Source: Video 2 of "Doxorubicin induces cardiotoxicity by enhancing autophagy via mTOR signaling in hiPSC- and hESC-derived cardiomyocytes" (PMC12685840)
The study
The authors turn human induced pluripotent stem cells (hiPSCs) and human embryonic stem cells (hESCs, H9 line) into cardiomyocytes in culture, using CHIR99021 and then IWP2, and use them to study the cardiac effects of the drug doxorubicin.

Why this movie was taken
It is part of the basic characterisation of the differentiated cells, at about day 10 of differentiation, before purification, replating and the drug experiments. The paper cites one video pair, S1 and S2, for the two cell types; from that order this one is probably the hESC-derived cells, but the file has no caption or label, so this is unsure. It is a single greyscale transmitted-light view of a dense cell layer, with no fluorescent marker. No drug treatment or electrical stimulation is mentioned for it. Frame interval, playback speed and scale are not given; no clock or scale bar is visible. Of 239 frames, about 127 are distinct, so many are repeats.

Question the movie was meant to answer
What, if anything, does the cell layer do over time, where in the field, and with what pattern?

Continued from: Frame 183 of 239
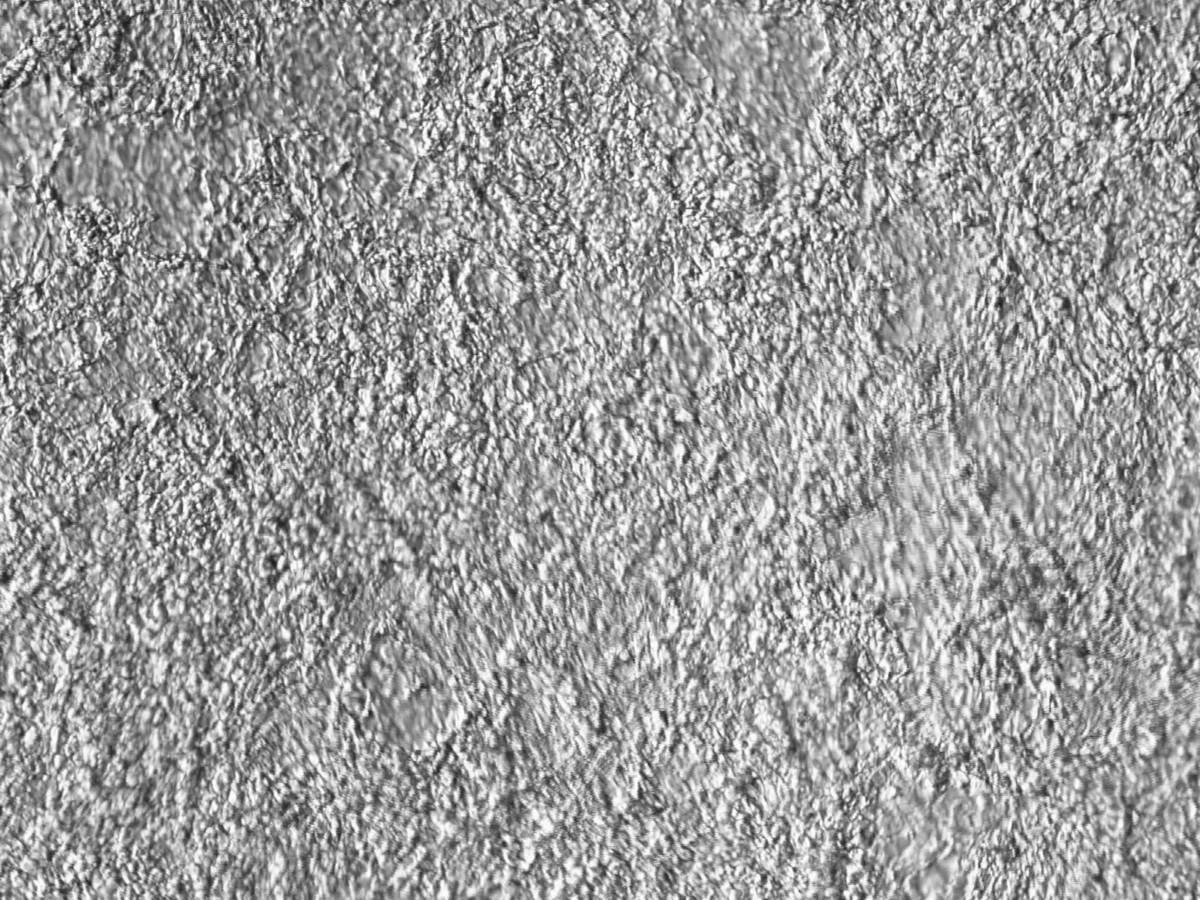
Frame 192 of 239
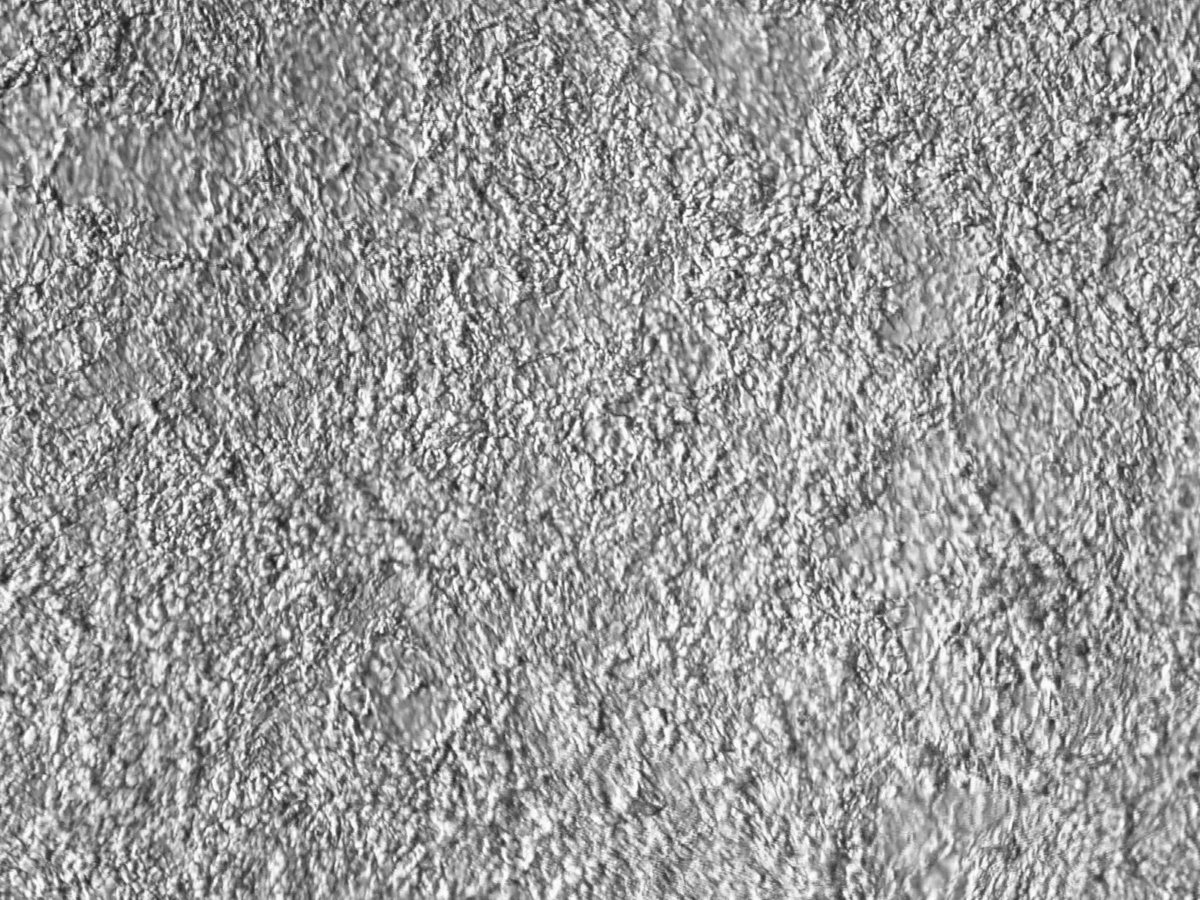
The sheet shortens and then lengthens between the right-hand island and the dark cluster, completing another reversible cycle. In the early step the cluster and lower-right tissue swing toward the island by about 0.5% of the field width, while the cells around the upper-left island move to the opposite side by about half that, and the tissue between island and cluster shortens by about 1.7%. In the last step these shifts largely reverse, that tissue lengthens by about 1.5%, and fringes reappear toward the lower right.

The right-hand island itself hardly moves, so shortening here comes from the cluster side being drawn toward it. Myocytes beside the cluster are probably contracting, though recoil of the lower-right tissue would move the cluster the same way. The upper left moves opposite to the lower right in both steps, so the two ends of the sheet are out of phase. A coupled layer with a delay across it would behave like this, and so would a passive end stretched by an active one. No rate follows from two isolated moments.

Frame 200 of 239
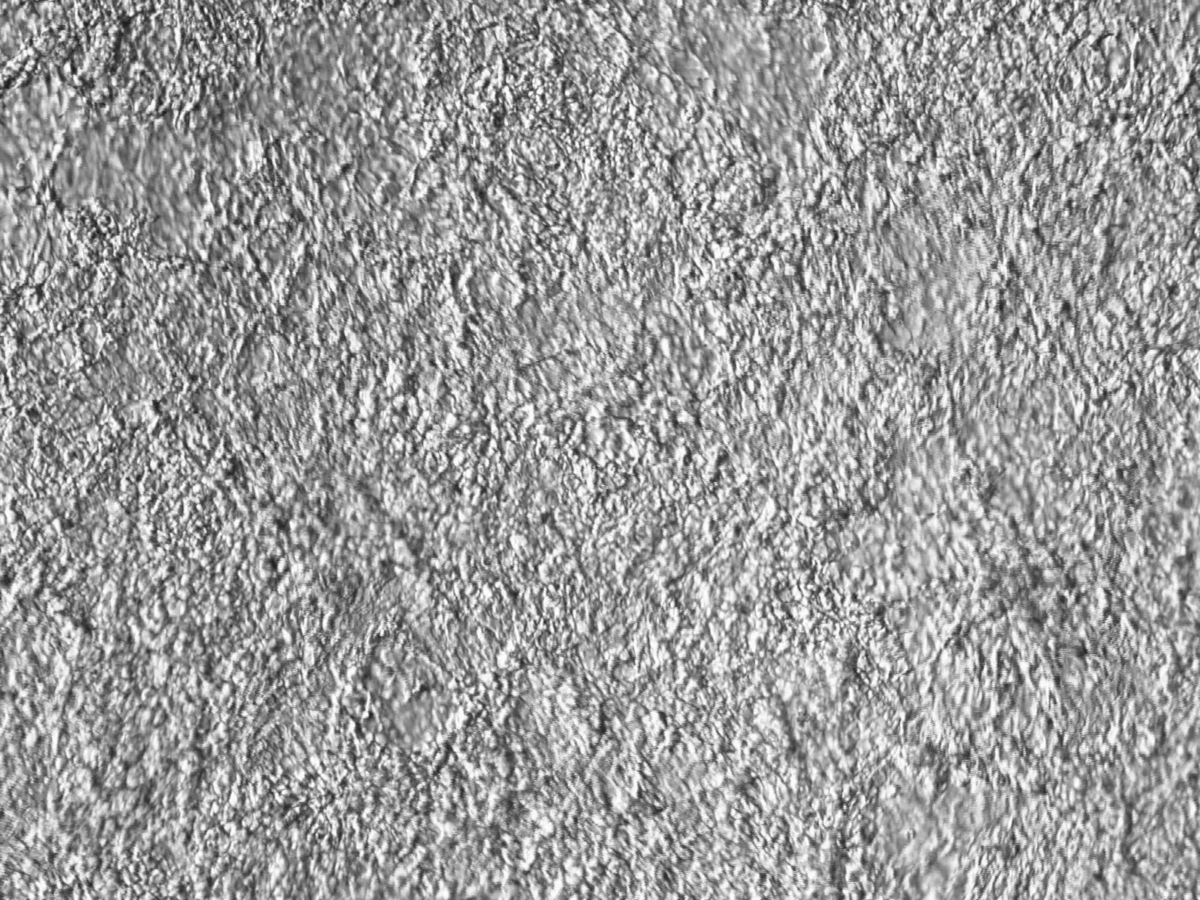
Movement in the sheet is now centred on the right-hand island, whereas at the previous distinct moment it lay at the lower right. After a hold, the island and the tissue below it move toward the dark cluster by 0.3 to 0.45% of the field width in the last step, the upper and lower centre follow by less, and the lower-right tissue moves slightly the opposite way. The tissue between island and cluster shortens by about 1%. Fringes fade at the lower right and appear around the island and, faintly, beside the upper-left one.

Fringes have now been seen at the lower edge, between cluster and island, around the island and in the upper left, at separate moments. This fits a movement that crosses the sheet along that diagonal, as excitation passing through gap junctions could produce, better than a jolt or focus change. The unknown time lost between moments leaves the direction open: the island cells could be shortening after the lower ones, or recoiling before them. Passive pull may add to either.

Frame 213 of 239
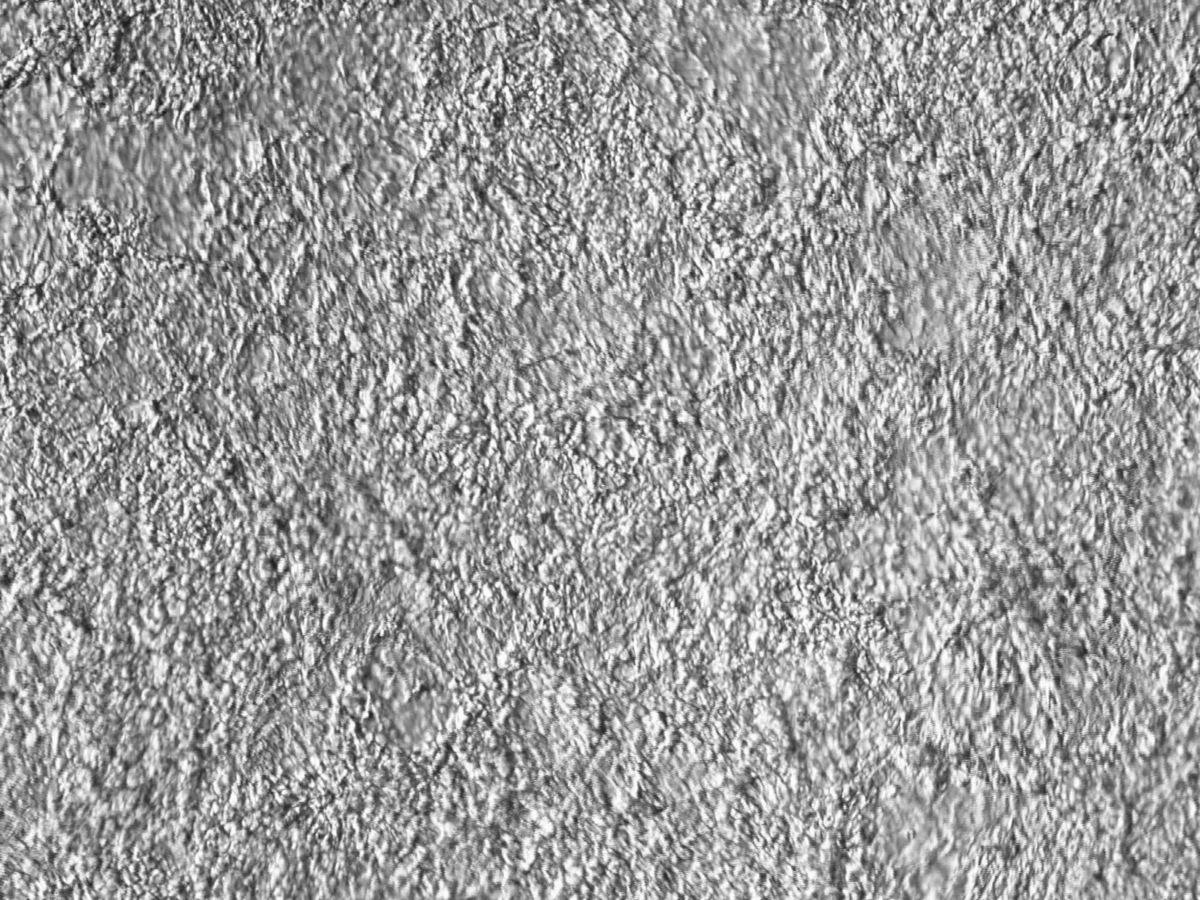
The sheet shows no new activity, because its latest moment is held. The cells around the right-hand island keep the streaks and comb-like fringes they had just gained, and the crowded cells below the upper-left island keep their spacing apart from faint flicker. Fringes that mark motion should not persist in tissue that has stopped, so this is one repeated instant, not a contracture.

In the living layer, myocytes on the right were probably still shortening, recoiling or being pulled by their neighbours, but nothing here shows which, or how fast calcium was cleared. The activity at the lower right and the later activity around the island need not belong to one beat, because an unknown amount of tissue time may be lost around each hold.

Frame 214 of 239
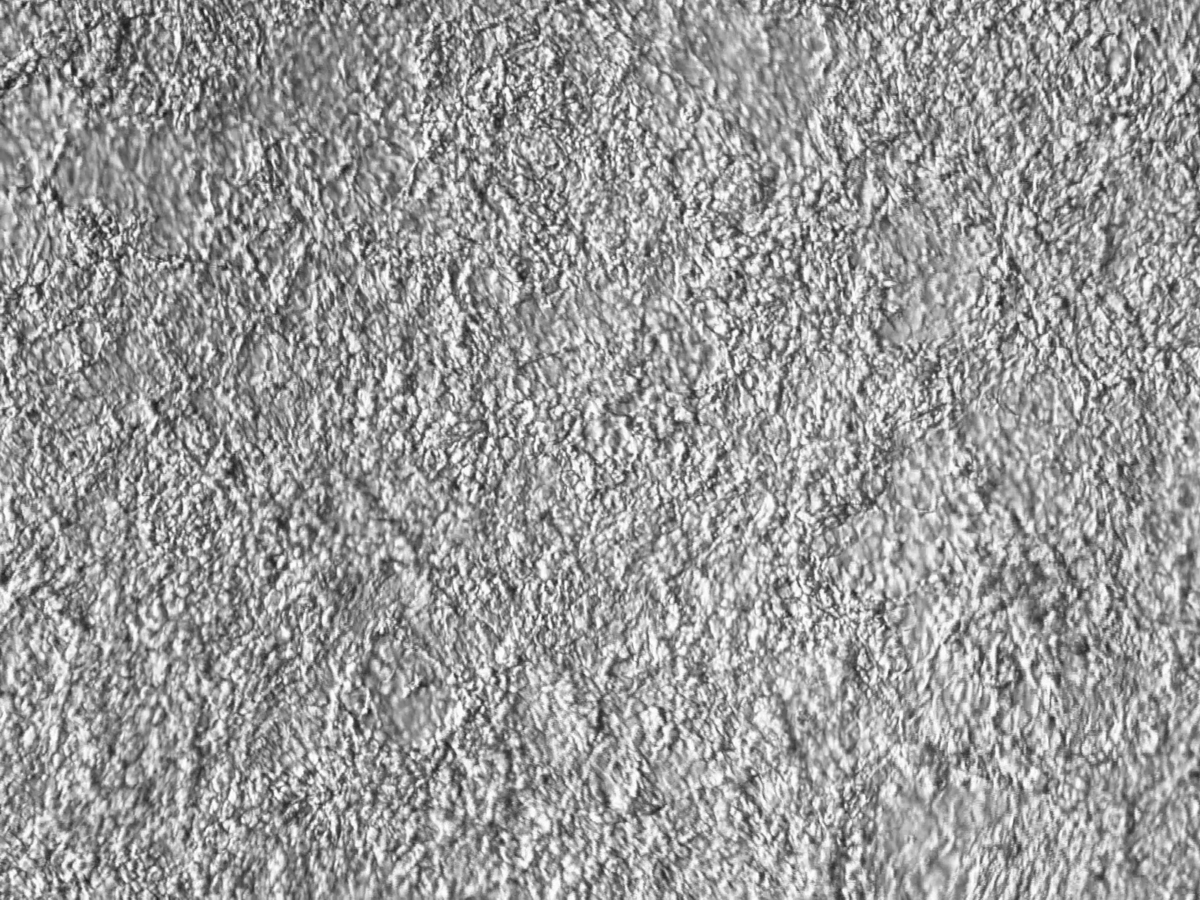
The layer around the right-hand island swings back in one step, most likely as the tissue there relaxes or is drawn back by its neighbours. The island and the cells below it move away from the lower edge by about 0.4 to 0.55% of the field width, and the dark cluster and lower centre follow by about 0.3%, while the upper-left cells stay put. The tissue between island and cluster lengthens by only about 0.4 to 0.8%, because the cluster travels with it. Smear and fringes around the island give way to crisp, rounded borders.

Calcium returning to stores and leaving the cells would let cross-bridges detach, while stretched neighbours and the attachment to the dish pull the tissue back. Faint fringes remain toward the lower right, so that tissue is probably still moving.

The layer again comes close to the spread arrangement it has revisited several times, which favours elastic recoil over migration or contracture. A single step gives no relaxation speed, and relaxation stays a reading because recoil and pull look alike.

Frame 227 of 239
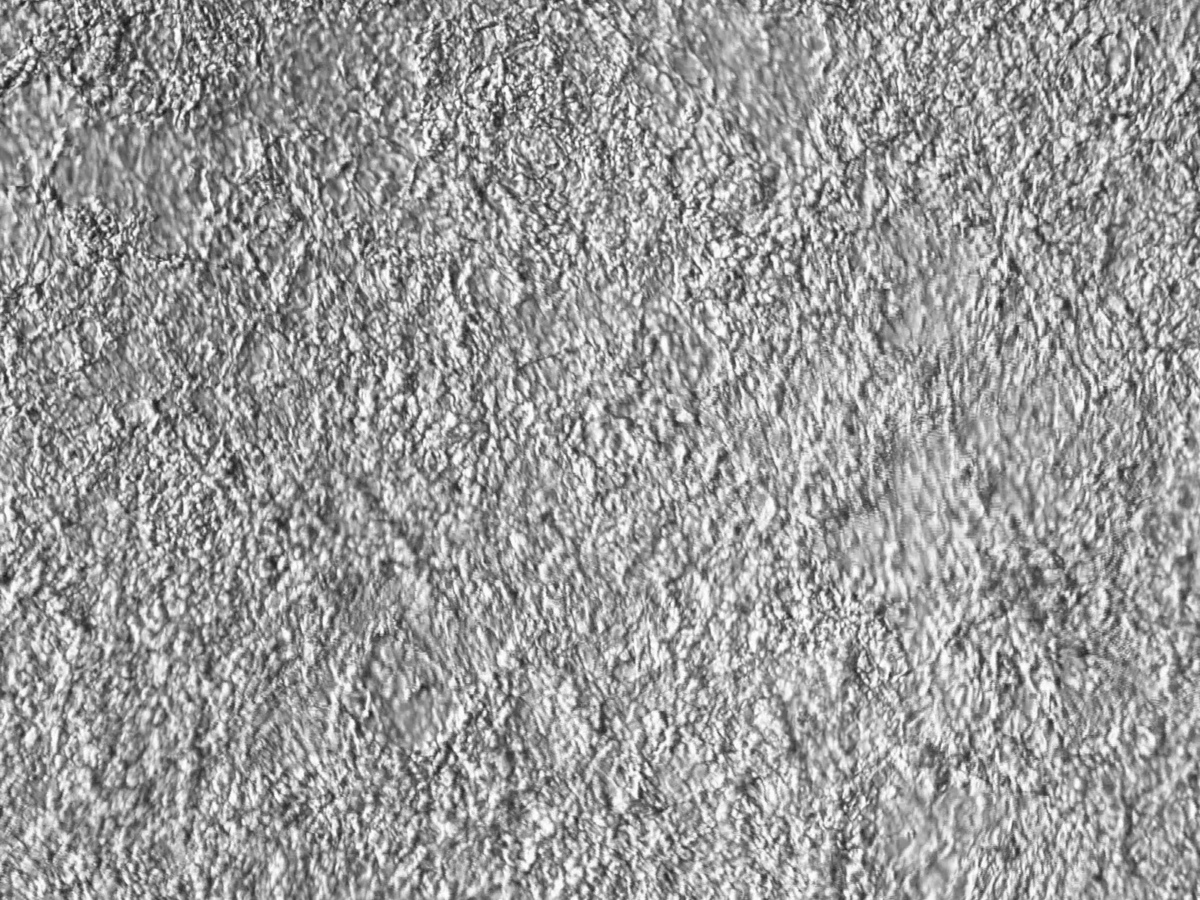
The lower and right parts of the sheet move together again after a short hold, with the fastest motion between the right-hand island and the dark cluster. In one step that patch, the cluster, the lower centre and the lower-right tissue shift toward the lower edge by about 0.25 to 0.4% of the field width, the island by less, and the upper-left cells slightly the opposite way. Strong comb-like fringes fill the patch between island and cluster, and its cells smear into steep streaks. The image is then held.

The layer nearly repeats two earlier moments, when the same patch carried strong fringes, so the same part of a recurring movement has probably been caught again. Coupled myocytes there are moving fast on repeated beats, through their own calcium release or because contracting neighbours draw them along. The tissue between island and cluster lengthens by less than 1%, so this step does not by itself show shortening of the patch. Opposite motion in the upper left argues against a focus change or a jolt to the dish.

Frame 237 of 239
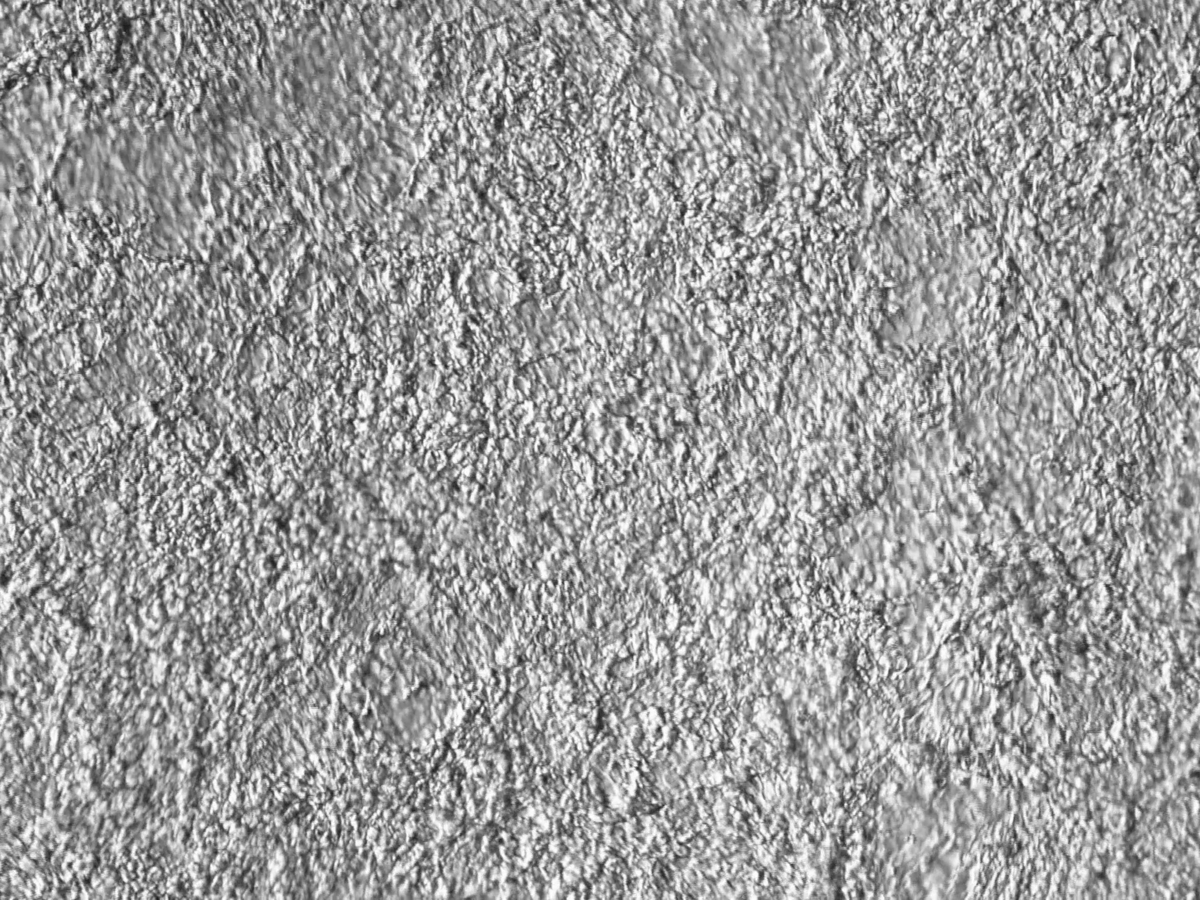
The sheet shortens between the right-hand island and the dark cluster and then begins to swing back, in two steps. In the early step the cluster and lower-right tissue move toward the island by about 0.3 to 0.45% of the field width, the upper-left cells and those beside the upper island shift the opposite way by as much, and the tissue between island and cluster shortens by about 1.7%. Fringes leave this patch and appear near the upper-left island, whose cells soften. In the last step the right island, the cluster and both centres swing back together, and the tissue between island and cluster lengthens slightly.

Loss of fringes on the right thus does not mean that its myocytes have relaxed: the patch is near its shortest when its borders look crisp. Cells in the upper left move while the right is slowing, so they take part in the cycle at another stage.

Overall, the layer keeps returning to the same arrangements through small, reversible local shortening and lengthening, which supports repeated, unprompted contraction. Pacemaker site, beat rate in seconds and true electrical coupling remain unresolved.

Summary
This dense sheet of probable hESC-derived cells most likely contracts repeatedly without stimulation. In such cultures, other work shows pacemaker currents triggering calcium release, cross-bridges shortening young sarcomeres, and gap junctions passing excitation on. None of these was measured here. The recording contains only about 19 distinct moments of the tissue, each held for 5 to 45 frames, so the still stretches are repeated images and not rests. The changes come at frames 46, 67, 76, 82, 96, 106, 130, 138, 152, 158, 171, 185, 192, 200, 214, 221, 228 and 235.

At each change, cell groups shift by up to about 0.5% of the field width, often in opposite directions on opposite sides. The tissue between the right-hand island and the dark cluster shortens and lengthens by up to about 1.8%. All 19 moments fall on one closed path of deformation: near frames 1, 46, 82, 130 and 228 that patch is short, and near 76, 106, 138, 192 and 214 it is long. The same movement is thus sampled again and again, and counting bouts of smearing would not count beats.

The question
The movie answers this largely. The layer makes small, reversible movements over the whole field, with total travel of roughly 0.3 to 0.6% of its width, largest between the right-hand island and the cluster but also clear in the upper left. Spontaneous contraction of cardiomyocytes is the best explanation. Migration, lasting retraction, contracture, a focus change or a jolt to the dish do not fit. The moving regions are not in unison: the stage of the cycle changes smoothly along the diagonal from lower right to upper left, by a little over half a cycle, and the fringes that mark fast motion lie in a matching order, from the lower right through the lower centre and the island-cluster patch to the right island and then the upper left.

From frame 171 on, successive moments advance by nearly equal parts of the cycle for equal numbers of frames, so the beat is probably regular. One beat would last about 24 or about 10 file frames, depending on which way the cycle runs, and sparse sampling leaves other values possible. Without playback speed this gives no rate in seconds. Myocytes cannot be distinguished from passively pulled neighbours, and the pacemaker lies unseen.

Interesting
First, the delay across the field suggests a wave. If the leg with the strong fringes is the contraction, it runs from lower right to upper left; the paper's companion film, which is sampled densely enough to follow, shows a regular movement with a fast rise, a slow return and a spread across the field. My confidence is moderate for the delay and low for its direction. Slow conduction is plausible, since young cardiomyocyte layers conducted more slowly than mature ventricle in other work (PMC6831300). Yet on rigid dishes neighbouring patches can contract with different shapes despite identical action potentials (PMC9299844), so delay in movement need not be delay in excitation. Calcium or voltage imaging at known speed, with and without a gap-junction blocker, would test it.

Second, cell borders soften and sharpen as the layer moves. Most of this goes with displacement within the plane, because local patches match closely once shifted, but some thickening or motion in depth may remain. My confidence is moderate. Fast imaging at several focal heights, with and without a myosin inhibitor such as blebbistatin, would test it.

Third, the strong local shortening between the right-hand island and the cluster could reflect more myocytes, better alignment or weaker attachment there. My confidence is moderate for the unevenness and low for its cause. Motion mapping followed by troponin T, connexin 43 and fibroblast-marker staining of the same field would separate contracting cells from cells being pulled.

